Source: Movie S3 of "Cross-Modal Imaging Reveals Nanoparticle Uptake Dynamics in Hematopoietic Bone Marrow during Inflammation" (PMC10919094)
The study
The authors inject fluorescent cross-linked iron oxide nanoparticles (CLIO-AF647) intravenously into mice with different degrees of inflammation and follow them in bone marrow by MRI, fluorescence imaging and microscopy. Groups are healthy controls, mice given lipopolysaccharide (LPS) into a thigh muscle, and streptozotocin-diabetic mice also given LPS (STZ+LPS).

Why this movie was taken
It is the STZ+LPS example in a set comparing the three groups at 10 min and 2 days after nanoparticle injection. It shows intravital confocal imaging of the calvaria (skull marrow) of a living Cx3cr1-GFP/+ mouse, about 10 min after injection. Green: Cx3cr1-GFP cells (monocytes/macrophages). Red: blood vessels, labelled with anti-CD31. White: CLIO-AF647. Single panel, 34 frames; the printed clock runs 00:00 to 04:32, probably min:s, about 8 s per frame (the methods give 1.89 frames per second, which does not match). Scale bar 50 µm.

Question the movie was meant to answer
Where are the nanoparticles relative to vessels and GFP cells shortly after injection, and how, if at all, do they move?

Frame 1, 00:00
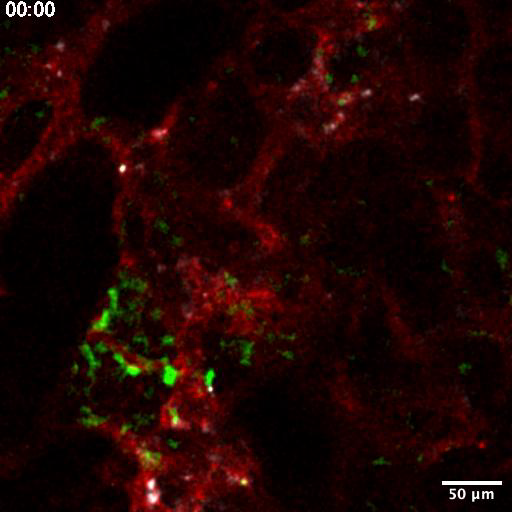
This is the living skull marrow of a diabetic, LPS-inflamed mouse. Thin-walled sinusoids, outlined by anti-CD31, wind between haematopoietic spaces and bone, both unlabelled and so dark here. Monocytes form in this marrow and leave through the sinusoid walls, while resident macrophages sit beside the vessels and sample the blood. Cx3cr1-GFP marks both, and in other work it is brighter in mature patrolling monocytes than in classical ones. CLIO particles arrive by blood; from there they can keep circulating, be captured by endothelium or phagocytes, or leak into the tissue. The movie tests which of these is under way at about 10 min.

Already, CLIO is unevenly distributed. It forms faint patches along some sinusoid segments and a few compact bright foci, mostly on or beside CD31-positive endothelium, with little signal in the dark spaces. The foci suggest particles concentrated in or on cells, probably by early endocytosis, though aggregates are possible. The brightest GFP cells, compact or elongated and roughly 10–20 µm long, cluster around one vessel branch; dimmer ones are scattered. One bright cell has a CLIO focus at its tip, but most lack obvious CLIO. Contact in one optical plane does not prove uptake, and only later frames can show whether cells or particles move.

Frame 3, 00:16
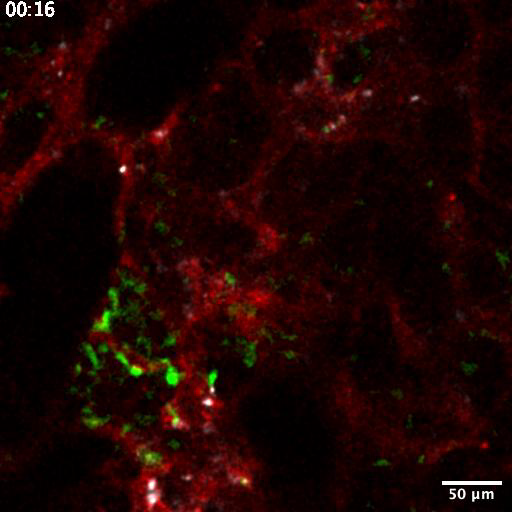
A CLIO-bearing object, probably a cell, has entered this stretch of sinusoid and is crossing it slowly, while most of the CLIO stays put. At 00:00 there was no bright focus in the CD31-positive area beside the GFP cell with CLIO at its tip. One about 6 µm wide appears there by 00:08, and at 00:16 a focus lies about 9 µm away, closer to that cell. If it is the same object, it moved at roughly 1 µm/s, far slower than free particles carried by blood. That would fit a leukocyte rolling or briefly tethering to endothelium, loaded with particles, though a small particle aggregate could also drag along the wall. Faint GFP lies beside it at 00:08, but weak GFP was already at that spot at 00:00 and does not follow the object at 00:16, so it more likely belongs to a dim cell that stays put. Two separate arrivals or a change in focal plane remain possible.

The tip focus keeps its place on its GFP cell, which supports attachment or uptake over chance overlap. The other bright foci and GFP cells hold position, with no clear spread of CLIO into the tissue.

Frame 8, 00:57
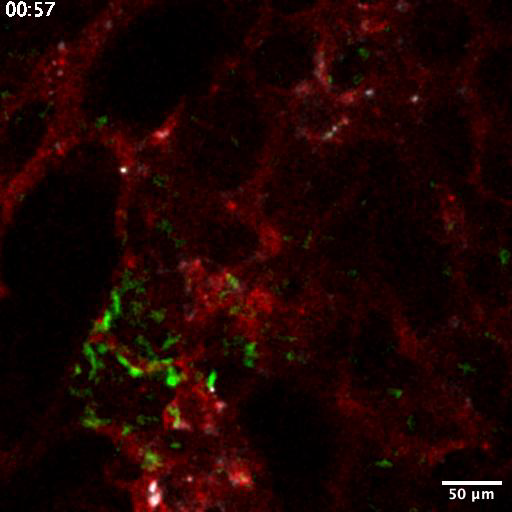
The object that entered the sinusoid has slowed to a creep, which suggests a leukocyte crawling on the endothelium rather than drifting particles. From 00:16 it covers about 10 µm toward the vessel margin by 00:49, roughly 0.3 µm/s, then barely moves by 00:57. That pace, near 19 µm/min, falls within the 9–36 µm/min reported for patrolling monocytes in other vessels (PMC5742122). It stays about 6 µm wide while its CLIO signal falls by more than half. The CD31 signal beside it stays at the sinusoid edge instead of travelling with it, so that signal reports endothelium and gives no evidence of an antibody-labelled blood cell. The object shows no clear GFP, so it is probably not a strongly Cx3cr1-expressing monocyte; a neutrophil or dim monocyte would fit. The fading could mean the object is turning or leaving the optical plane; it does not by itself show particle release, and a small cell–particle aggregate is still possible.

The tip focus stays with its GFP cell as its neighbour moves off, so the two are separate. The other main CLIO foci and bright GFP cells stay put, consistent with retained particles and resident or adherent cells, and CLIO still shows no clear spread into the tissue.

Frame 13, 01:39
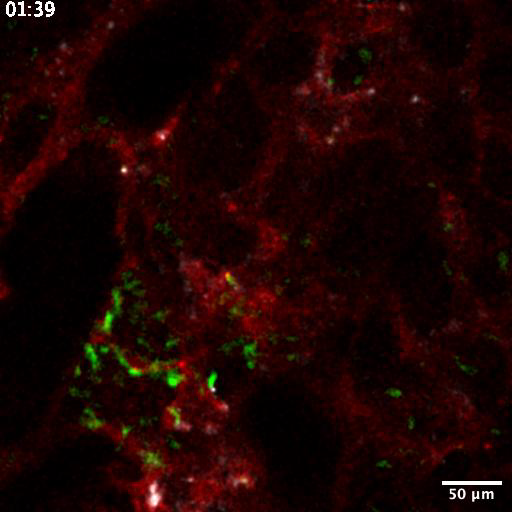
The object that had been creeping along the sinusoid now pauses at the vessel margin: it shifts less than 2 µm between 00:57 and 01:30, then edges about 2 µm further outward by 01:39. Its CLIO is down to about a third of its level at 00:24. Firm adhesion of a blood cell to inflamed endothelium would explain the pause, since LPS raises adhesion molecules in many vascular beds. A trapped aggregate would also stop, so the pause does not identify the object. The CD31 signal next to it brightens and dims between frames without shifting, as expected of the vessel wall.

Elsewhere, a small CD31-rich spot appears at the tip of a dim GFP cell in the central sinusoid plexus by 01:06, strengthens, and stays to 01:39. It could be a platelet or leukocyte fragment held against a monocyte or macrophage, or vessel wall shifting into the optical plane. It carries no obvious CLIO, so it is not evidence of particle uptake.

The tip focus and the other main CLIO foci remain in place, as do the bright GFP cells. Over this interval particle retention dominates, with no visible transfer between cells or spread into marrow.

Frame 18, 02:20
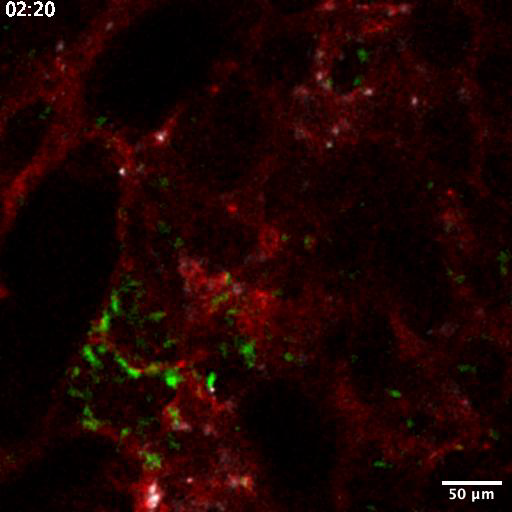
The object at the sinusoid margin is on the move again, leaving the bright CD31 edge for the mouth of a thin, faint CD31-positive strand that joins the sinusoid there. It creeps outward another 5–6 µm between 01:39 and 02:20, about 0.13 µm/s, while the CD31-rich edge it had rested against stays where it was. Its CLIO keeps fading to less than a fifth of its level at 00:24. A leukocyte crawling into a narrow side vessel that dips out of the optical plane would explain both. Crossing the endothelium would look similar in a single plane, so transmigration is neither shown nor excluded, and an aggregate pushed along by slow flow remains possible.

The inflamed marrow otherwise holds its captured CLIO: the tip focus stays with its GFP cell, and the perivascular foci keep their places. Two and a half minutes of stable position fits particles bound or internalised, though resolution cannot separate these. CLIO shows no broader spread into the marrow.

A faint GFP signal in the sinusoid beside the tip cell stays at one spot, where it has flickered near the detection limit since 00:00, so it is probably a dim adherent or perivascular cell and not a passing one.

The CD31 spot on the dim GFP cell fluctuates but persists. That cell shortens from about 12 to 9 µm, drawing up against the spot, as a monocyte retracting its rear might; a different slice could look alike.

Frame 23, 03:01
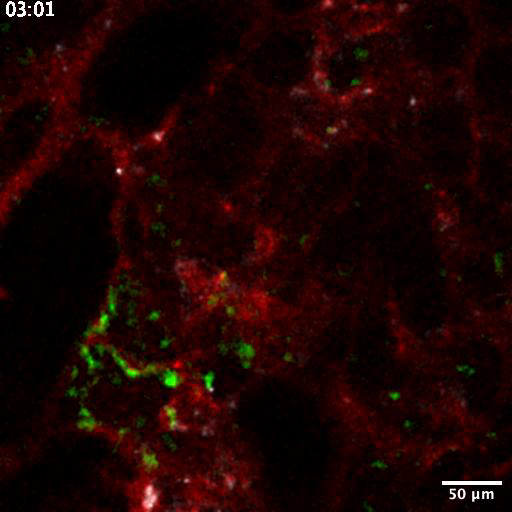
The CLIO-bearing object comes to rest just outside the bright sinusoid edge, while a second, fainter carrier passes inside the sinusoid. The first creeps a last 5 µm along the faint CD31-positive strand, at about 0.12 µm/s, and barely moves after 02:53. A leukocyte wedged in a narrow side vessel, or one stopped just beneath the endothelium, would explain this. In the same sinusoid a spot with both GFP and weak CLIO appears at 02:28, lies about 20 µm further on at 02:36 and another 8 µm on at 02:45, then is lost. If it is one object, it slows from about 2.5 to 1 µm/s, as a monocyte carrying particles and rolling along the wall might; three faint frames cannot settle its identity. A CLIO spot without GFP appears close by at 03:01.

The rest of the captured CLIO stays in place. The tip focus stays on its GFP cell through 03:01, now for three minutes, although it looks dimmer from 02:36. The perivascular foci also keep their positions relative to nearby vessels. Slight dimming is within what a depth shift could cause, so it does not show release or degradation.

A dim GFP cell in the tissue beside the bright cluster goes from elongated to more compact by 02:45 and stays so. Cortical remodelling or retracting processes would explain this, as would a different slice through the cell. In the upper plexus, GFP appears beside a CLIO patch only at 03:01, too briefly to call uptake.

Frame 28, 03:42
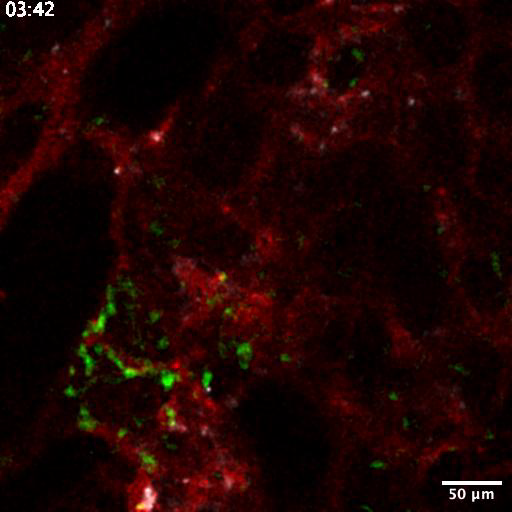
The marrow keeps its captured CLIO in place, and the GFP cell is still holding its tip focus at about three and a half minutes. That focus brightens again by 03:26, so the dimming at 03:01 was most likely a small depth shift, not particle loss. Its persistence fits particles firmly bound to the cell surface or already in endosomes.

The object that crept out past the sinusoid edge now rests on the faint CD31-positive strand, so it is still trapped or adherent there. Inside the sinusoid, CLIO brightens for a single frame at a wall deposit at 03:09, and a small CLIO spot shows beside it at 03:18. Particles or loaded cells are therefore probably still travelling in this blood, too fast to follow at 8 s per frame. CLIO shows no broader spread into the marrow.

In the upper plexus, the GFP beside the CLIO patch is gone by 03:09 while the CLIO remains. A monocyte passing through the plane would explain this, though so would noise; either way, the patch does not depend on that GFP signal and probably sits on endothelium or a GFP-negative phagocyte.

The elongated GFP cells keep lining their vessel branch, as expected of perivascular macrophages or adherent monocytes. At 03:42, GFP overlaps CD31 at the edge of the largest perivascular CLIO deposit, but one frame cannot show whether a cell has arrived.

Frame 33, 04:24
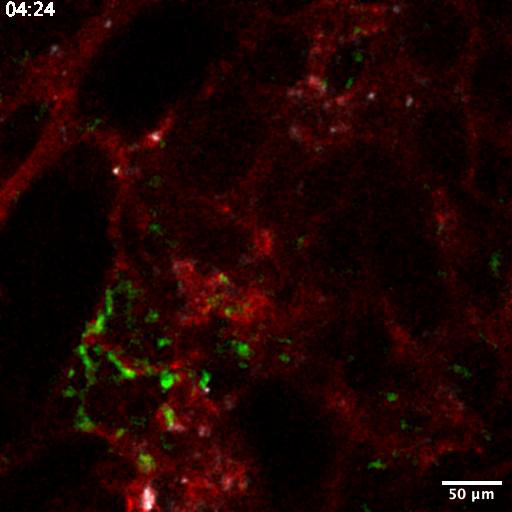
Captured CLIO stays put to 04:24, while the GFP cells adjust their shape without visibly travelling. The tip focus has now stayed with its GFP cell for nearly four and a half minutes. The perivascular foci also persist, and the object resting just outside the bright sinusoid edge has not moved on along its faint CD31-positive strand. CLIO still shows no broader spread into the marrow. Retention by cells or vessel wall therefore remains the best reading, although binding and internalisation still look alike.

The GFP overlap at the edge of the largest CLIO deposit lingers for a few frames but is gone by 04:24, while the deposit remains. A brief contact by a monocyte or its process could explain this, as could a depth shift, so it does not support lasting uptake there.

A GFP cell in the tissue near the tip cell keeps a two-part form, a bright body with a smaller lobe below it that has been there since the opening frame. The lobe dims from 03:59, and the link between lobe and body is faint by 04:24, while the body stays bright and hardly moves. A macrophage or monocyte thinning or withdrawing a process would fit, though a slightly different optical slice would look similar. At the end of the bright cluster, GFP traces an arch by 04:07, perhaps a process curving around a neighbour.

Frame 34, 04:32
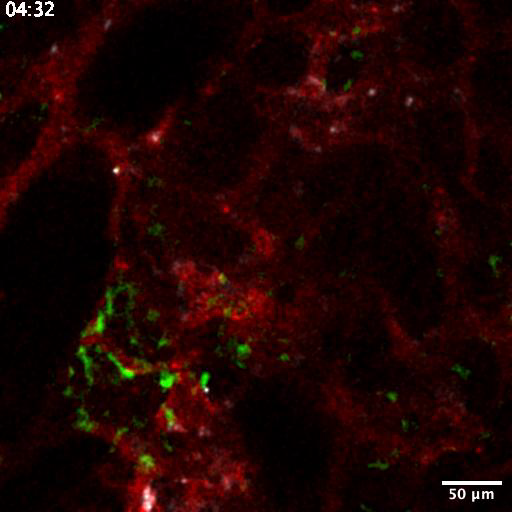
Little changes in this last 8 s: the marrow ends the movie still holding its captured CLIO. The tip focus remains on its GFP cell, and the perivascular deposits keep their places. The two-part GFP cell in the tissue keeps its body and faint lower lobe in the same positions, so it has not travelled. The GFP arch at the end of the bright cluster, visible since 04:07, persists, which makes a one-frame flicker unlikely but does not exclude a depth shift.

Over the whole movie, nearly all concentrated CLIO stays on or beside CD31-positive vessels, and most of it lacks clear GFP. By this early time, endothelium or GFP-negative phagocytes have therefore probably captured more than the Cx3cr1 cells. The one mover that can be followed for long entered a sinusoid, crept across it and came to rest on a faint CD31-positive strand just outside the bright edge, about 30 µm from where it appeared. Its crawling-like speed depends on the printed clock. Particles in fast flow would be missed at this frame rate, and slow leakage could take longer than four and a half minutes to show.

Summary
Marrow sinusoids bring CLIO in by blood, and their endothelium and neighbouring phagocytes can capture it. When the movie opens, about 10 min after injection, CLIO is already concentrated in patches and compact foci on or beside CD31-positive vessels. These stay with their vessels to 04:32, apart from a small drift of the whole tissue, so the marrow is mainly holding particles caught earlier. One Cx3cr1-GFP cell keeps a CLIO focus at its tip throughout.

The clearest mover is a CLIO-bearing object about 6 µm wide. It appears inside a sinusoid by 00:08, slows from about 1 to 0.3 µm/s, pauses at the margin until about 01:30, then creeps outward at about 0.1 µm/s. It comes to rest by about 03:00 on a thin, faint CD31-positive strand just outside the bright sinusoid edge, and is still there, dim, at 04:32. A leukocyte crawling into a narrow side vessel would explain this; transmigration or an aggregate pushed along by flow remains possible. A fainter spot with GFP and CLIO passes through the same sinusoid at 02:28–02:45. The bright GFP cells keep lining their vessel branch. Dimmer ones change outline with little travel, as probing macrophages or monocytes might, though depth shifts could contribute.

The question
The movie answers partly. Position is fairly clear: nearly all concentrated CLIO lies on or beside CD31-positive vessels, roughly a tenth or less of it overlaps GFP, and few GFP cells carry obvious CLIO (00:00, 02:20, 04:32). Contact persists in the tip cell, but one optical plane cannot separate binding from uptake.

Movement is only partly answered. Main foci hold place (compare 00:00 with 04:32), one object moves across and out past a sinusoid edge (00:08–03:01), and CLIO signal in the CD31-dark tissue does not rise. Particles in fast flow would be missed at about 8 s per frame, if the printed clock is right, and slow leakage needs longer. One STZ+LPS movie cannot show an effect of diabetes or inflammation.

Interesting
1. The brightest GFP cells line a vessel branch with little CLIO, while stronger deposits elsewhere often lack clear GFP (00:00–04:32). Endothelium or Cx3cr1-negative macrophages may capture particles first. The pattern is fairly secure here; the cause is not. Test by staining for stabilin-2, CD169 and F4/80, and by sorting CLIO-positive cells.

2. The moving object leaves the bright sinusoid edge and stops on a faint CD31-positive strand (01:39–03:01). Particle-loaded leukocytes may lodge in narrow side vessels or begin to leave the blood there. The path is secure; the identity of the object and its side of the endothelium are not. Test with z-stacks over time, a flow tracer to show whether the strand is perfused, and Ly6G and Ly6C labelling.

3. The tip focus, about 3 µm wide, stays at one end of its GFP cell for the whole movie. It could be a polarised endosome or surface cluster, or an adjoining GFP-negative cell. Persistence is clear; location inside the cell is a guess. Test with a membrane dye, surface quenching and correlative electron microscopy.

